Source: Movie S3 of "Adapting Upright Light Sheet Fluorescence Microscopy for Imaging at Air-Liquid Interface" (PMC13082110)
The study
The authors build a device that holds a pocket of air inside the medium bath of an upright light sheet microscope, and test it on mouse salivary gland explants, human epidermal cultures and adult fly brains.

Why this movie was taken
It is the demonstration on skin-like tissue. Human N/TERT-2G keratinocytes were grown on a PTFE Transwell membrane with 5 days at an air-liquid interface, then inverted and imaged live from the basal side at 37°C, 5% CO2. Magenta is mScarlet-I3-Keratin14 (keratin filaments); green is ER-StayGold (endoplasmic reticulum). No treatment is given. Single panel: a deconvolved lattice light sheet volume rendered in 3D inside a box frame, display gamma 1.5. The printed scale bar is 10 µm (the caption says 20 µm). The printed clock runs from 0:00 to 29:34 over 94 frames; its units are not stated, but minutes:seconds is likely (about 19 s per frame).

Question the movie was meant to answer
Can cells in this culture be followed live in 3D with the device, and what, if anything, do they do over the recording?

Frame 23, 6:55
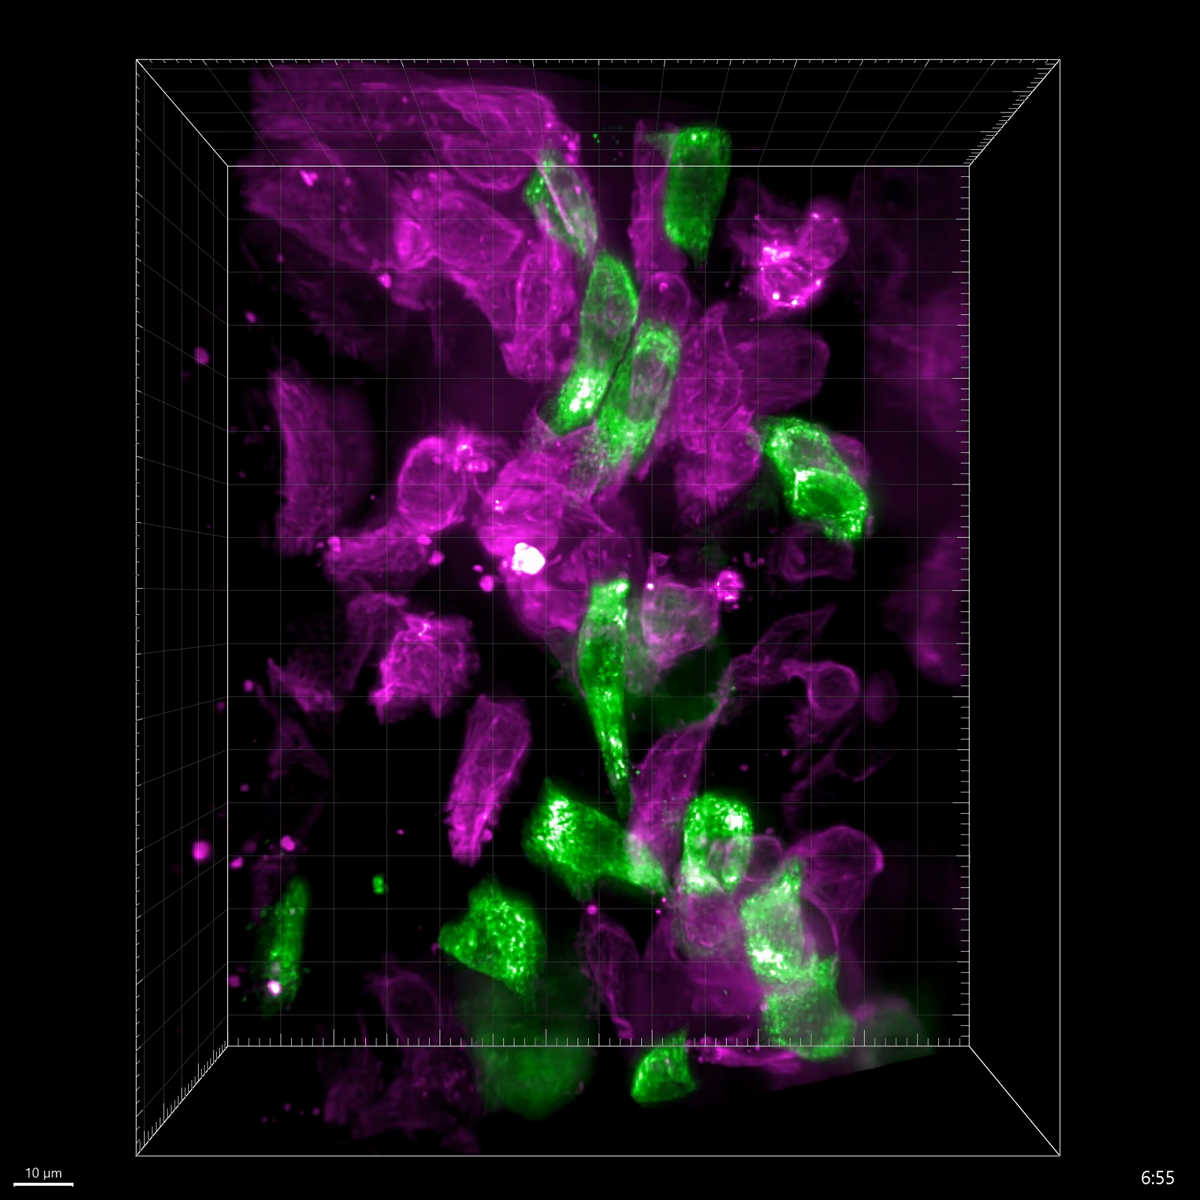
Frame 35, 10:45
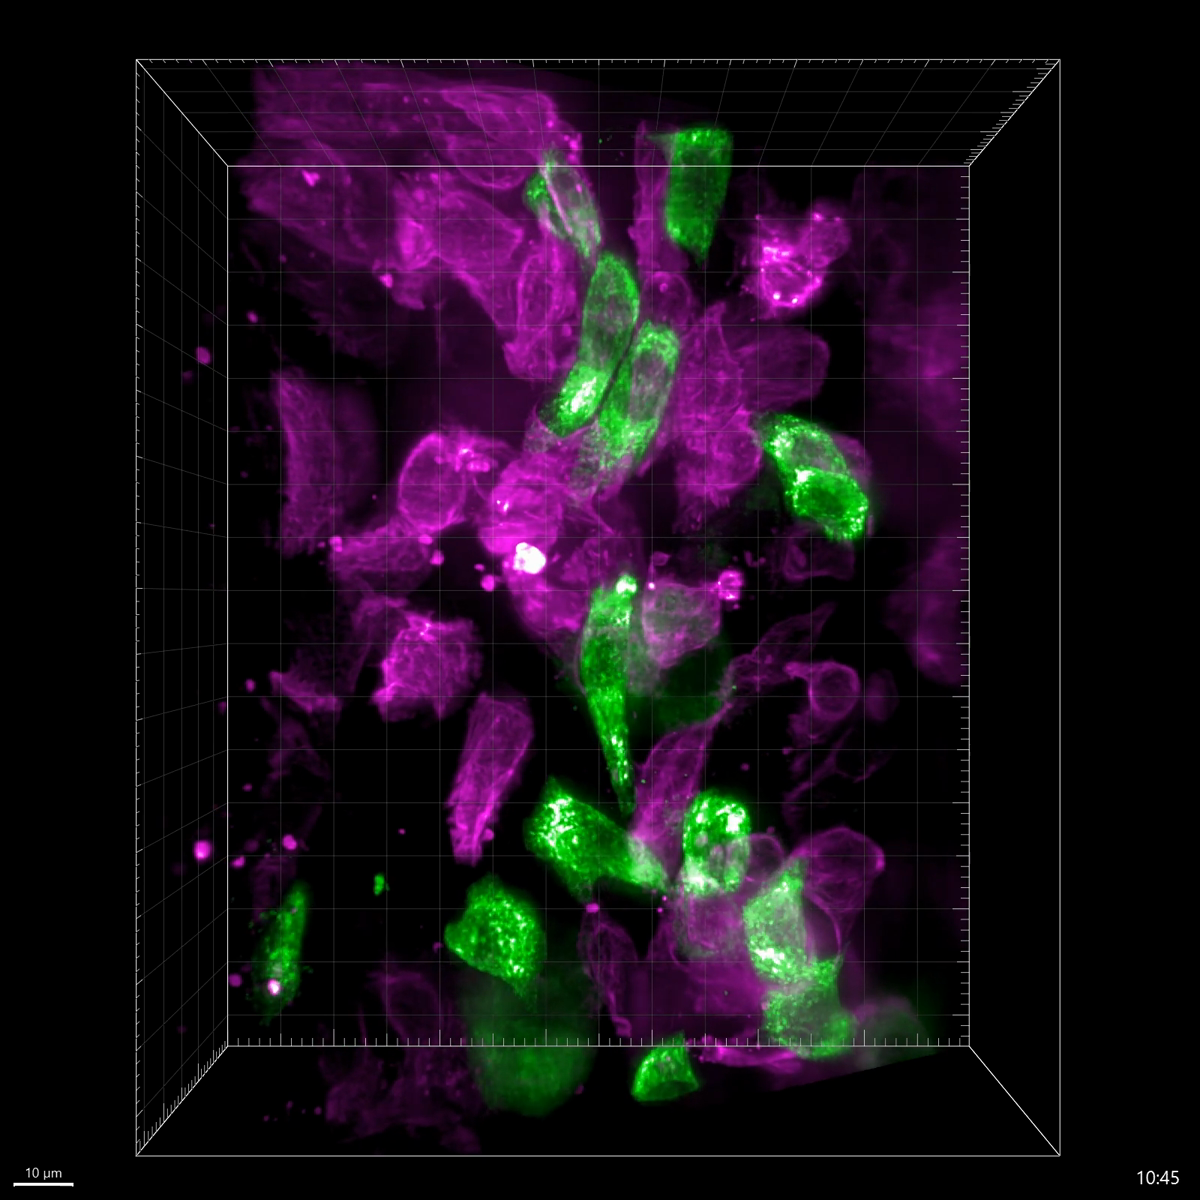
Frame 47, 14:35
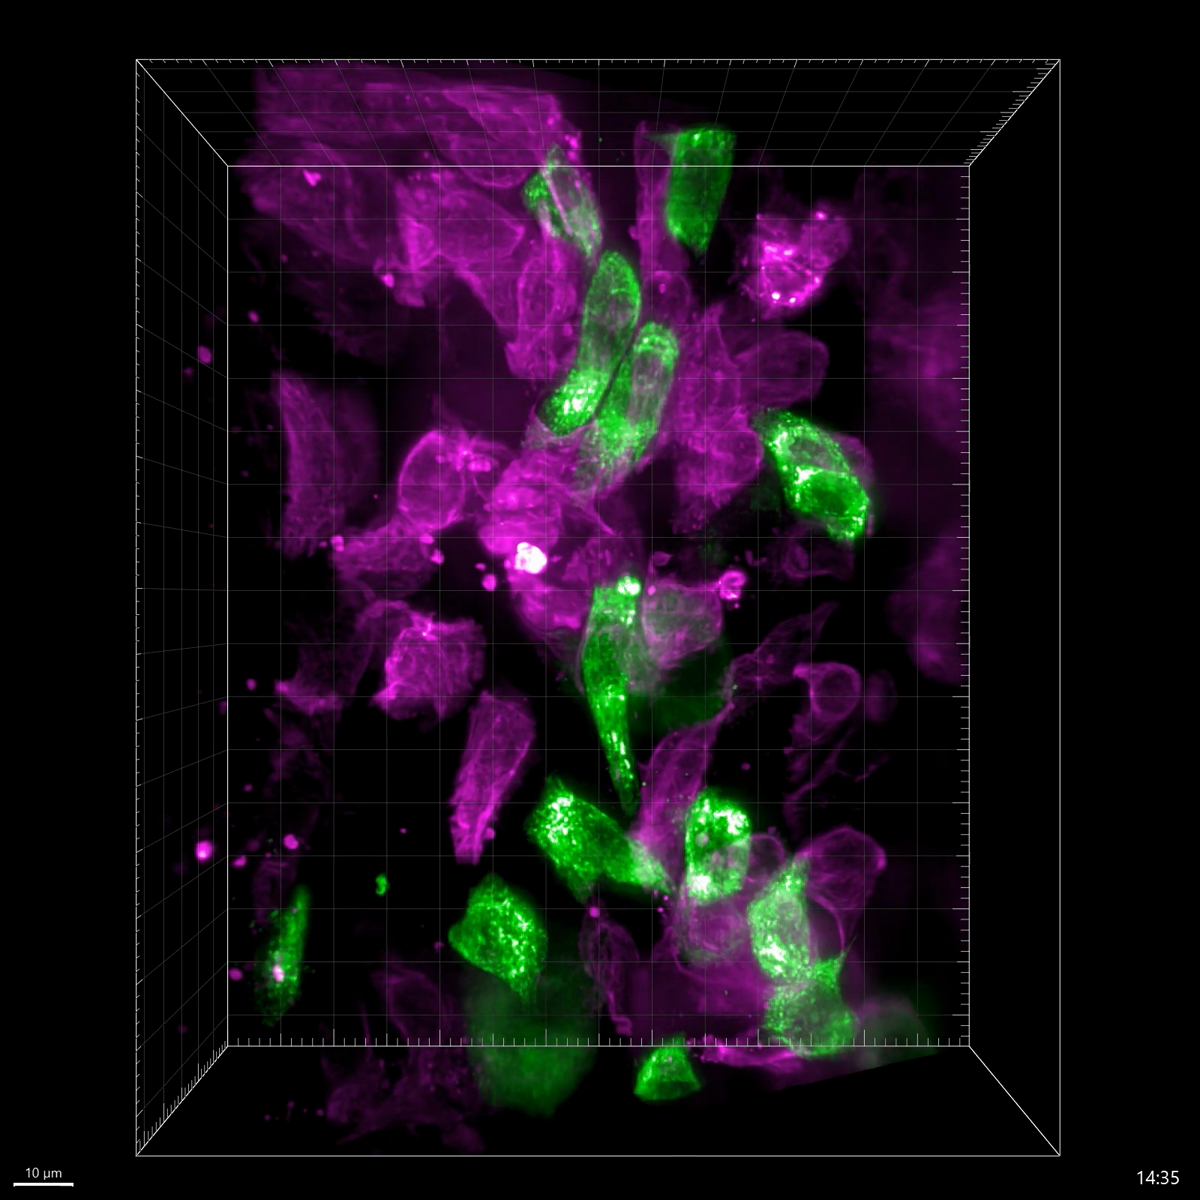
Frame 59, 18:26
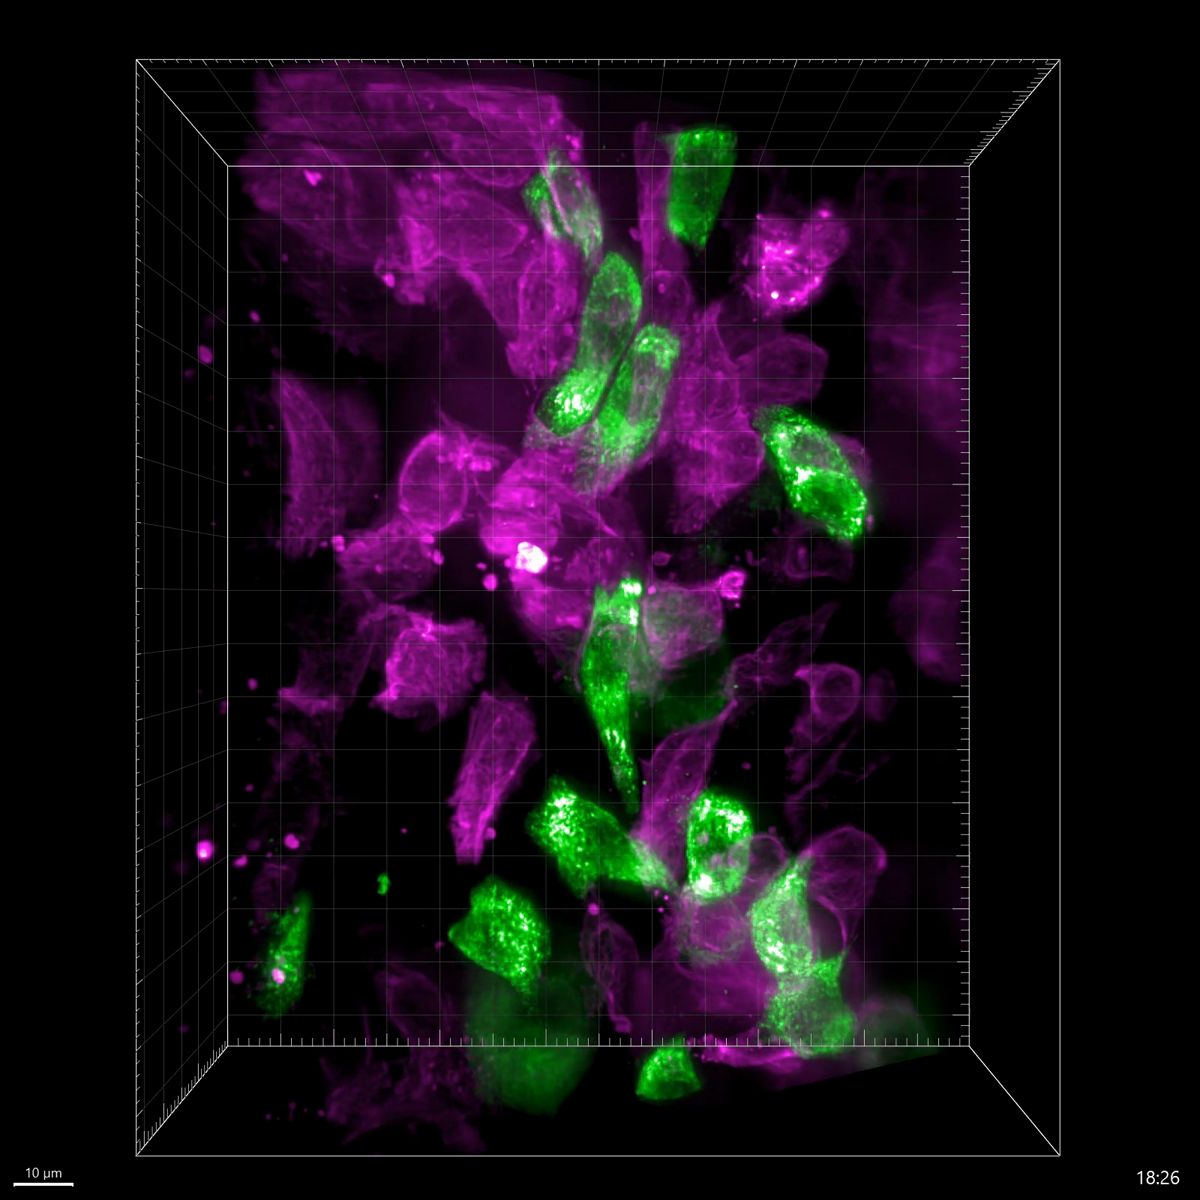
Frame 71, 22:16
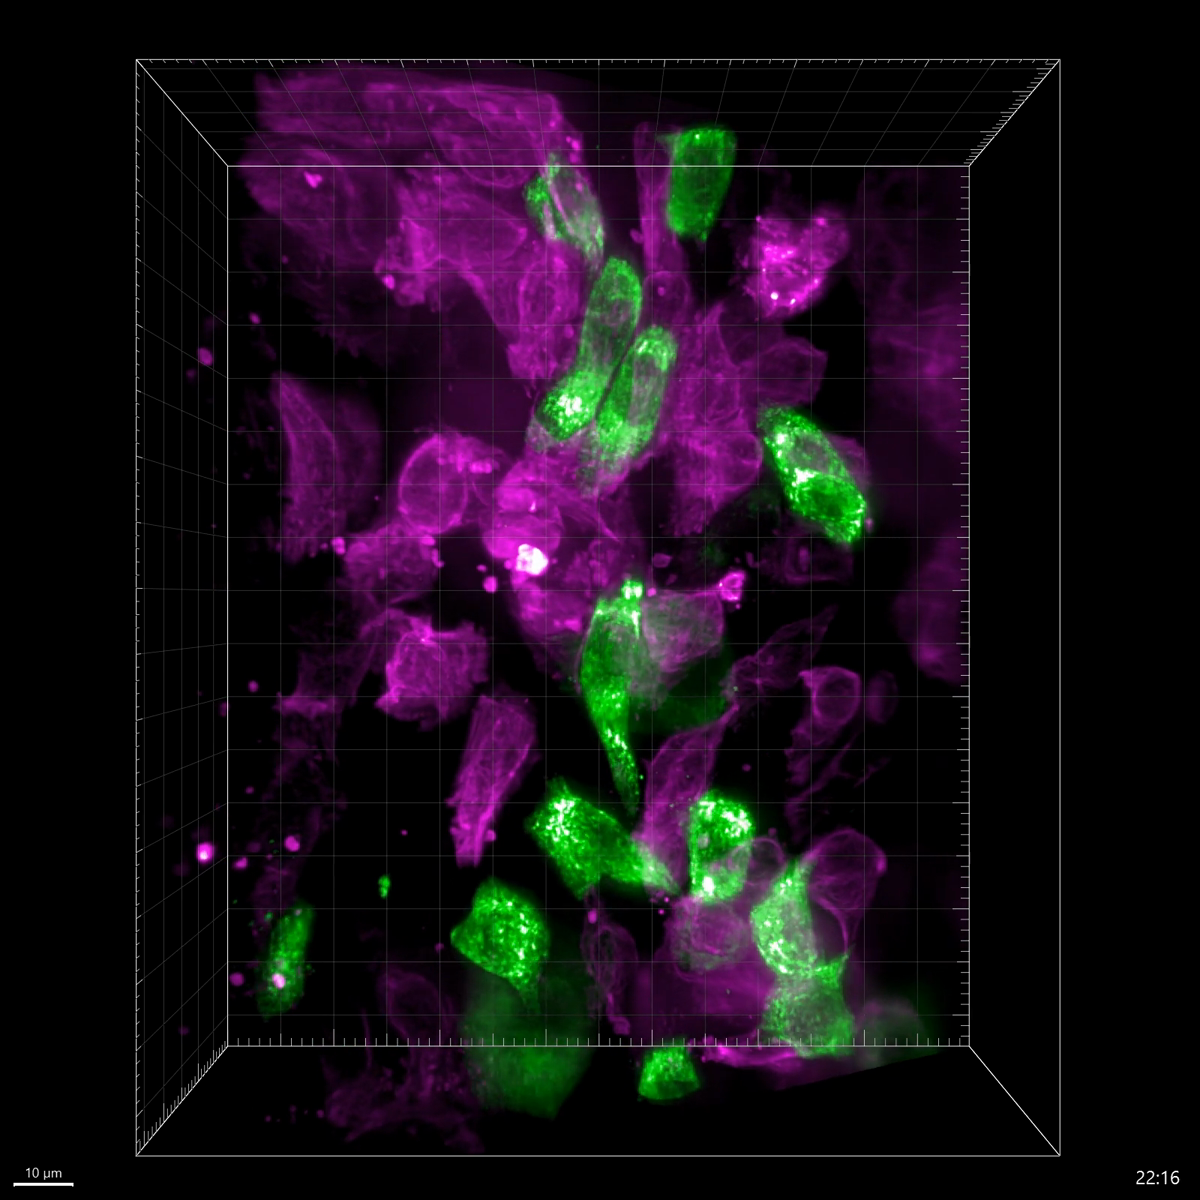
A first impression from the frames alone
Several unconnected cells withdraw one end over the same half hour, in different directions and at different times. Seen: each cell loses about 3-5 µm from one end while its other end largely stays. The uppermost cell's lower end moves up, the edge cell's upper end moves down and then largely stops after about 22 min, and the keratin-labelled cell's lower end moves up. Inference: opposite directions and unequal timing argue against one rigid drift or tilt and favour contraction or adhesion loss at individual ends. A shared trigger, such as light dose, inversion or a changed air or fluid environment, could still act on all of them. If exposure-induced, it is a hidden cost of the method; if spontaneous, it is cell dynamics that static sections would miss.

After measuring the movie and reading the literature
A few skin-culture cells pull in one end
In a half-hour recording of lab-grown human skin cells, one cell clearly shortens by about 5 µm and another draws in an arm by about 3 µm, while two other cells named by the first reader do not simply shorten; ordinary cell movement is the likeliest cause, but it was not tested.

Two of the four named cells withdraw one end; one does so only in part and one does not. The cause is untested: this is one recording, with no light-dose or settling control and no label for contraction or adhesion.

The field drifts by 1.7 µm during the first 12 minutes or so, together to within about 0.2 µm. After removing this, the uppermost ER-labelled cell still loses 4.4-5.7 µm from its lower end, mostly between 7 and 26 minutes. High gain shows no faint end left, and Movie S4 shows the same end rising about 5 µm and trailing thin strands. Its contents move up by 0.5 µm near the top, growing to 3.6 µm near the bottom, so the visible cell shortens instead of sliding out of view. Its far end may still be cut by the top of the volume. The arm of a second cell draws in by about 2.8 µm, earlier, while that cell's projected area stays the same.

The edge cell's upper end moves down 2.4-5.3 µm, but its lower end advances by 2.3-3.4 µm, its signal rises by about half and its length falls by only 0.3-2.0 µm. It moves, turns or comes into view. The elongated keratin 14 cell does not withdraw: its lower end shifts by at most 0.5 µm, the wrong way. A short keratin-labelled rod appears to round up but could not be measured reliably.

Is there a common withdrawal? The two measures disagree. Of nine ER-labelled regions, two lose more than 10% of their area, two gain more than 10% and five barely change. Yet at the highest threshold six of twelve cells are more than 1 µm shorter and one is longer. Some of those six depend on the threshold, but the lean toward shortening counts against simple balanced motility, and keeps a shared trigger from mounting or light open at about 20%.

I still favour ordinary, unsynchronised shape change, at about 68%, because timing and direction differ and area is not lost across the field. The paper itself says cell shape changes were observed in this movie and marks an extension in Figure 3C; it measures no withdrawal. Figure S2 shows only how the membrane is cut and mounted. The nearest paper opened shows live shape dynamics and loss of matrix attachment in a stratifying human culture, and rear retraction is known in single migrating keratinocytes. What is left as new is the measurement of two withdrawals in one field.

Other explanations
(a) Shared response to light, cutting, inversion or mounting: about 20%. For: lengths lean toward shortening; the mount settles 1.7 µm in the first 12 min, when the arm withdraws. Against: area does not fall across the field; onsets spread; the uppermost cell retracts mainly after settling. Cannot be excluded. (b) Rigid drift, tilt or perspective as the whole cause: under 4%; landmark residuals about 0.2 µm, and graded motion inside the uppermost cell. Entry into view or focus probably contributes to the edge cell. (c) Threshold or bleaching: under 3% for the uppermost and arm cells; ER bright percentiles fall 2-3% and K14 14%. It may explain the single-threshold changes in other cells. (d) Delamination of basal cells: about 5%; no depth track or layer marker. (e) Clipping at the top of the volume: lessened by a check, but the hidden end is still unknown.

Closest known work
PMC13082110 (source, opened): same movie; reports cell shape changes and one extension, not withdrawal. PMC13759492 StrataChip (opened in passages), the nearest other paper: live 3D imaging of human keratinocytes in a stratifying culture, layer-specific shape dynamics, basal cells progressively losing matrix attachment; differs in device, labels and in not scoring one-ended withdrawal in the passages read. PMC10881163 (opened in passages): single human keratinocytes with protruding front and retracting back in flat culture. PMC7099034 (opened in passages): granular cells expand then flatten; different layer and event. PMC8718804 (abstract only): blue light affects motility of PC3 cells. LEFT AS NEW: only the measurement of two withdrawals in this field.

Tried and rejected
Drift, threshold, rendering, whole-cell sliding of the uppermost cell and field-wide area loss as full explanations. Not settled: clipping of the hidden end, depth drift, entry of the edge cell into view. Corrections after checking: my first draft called gains and losses balanced in most cells; only 4 of 9 ER regions are near balance (arm, central pair, right, 540,830). It gave the K14 lower end as within 0.3 µm; it is within 0.5 µm. It said the K14 rod loses 1 µm or less; the rod is not measurable on these axes. K14 cells at 410,670 and 660,800 recede at the top and advance below at some thresholds, but crowded neighbours and clipped axes make this weak.

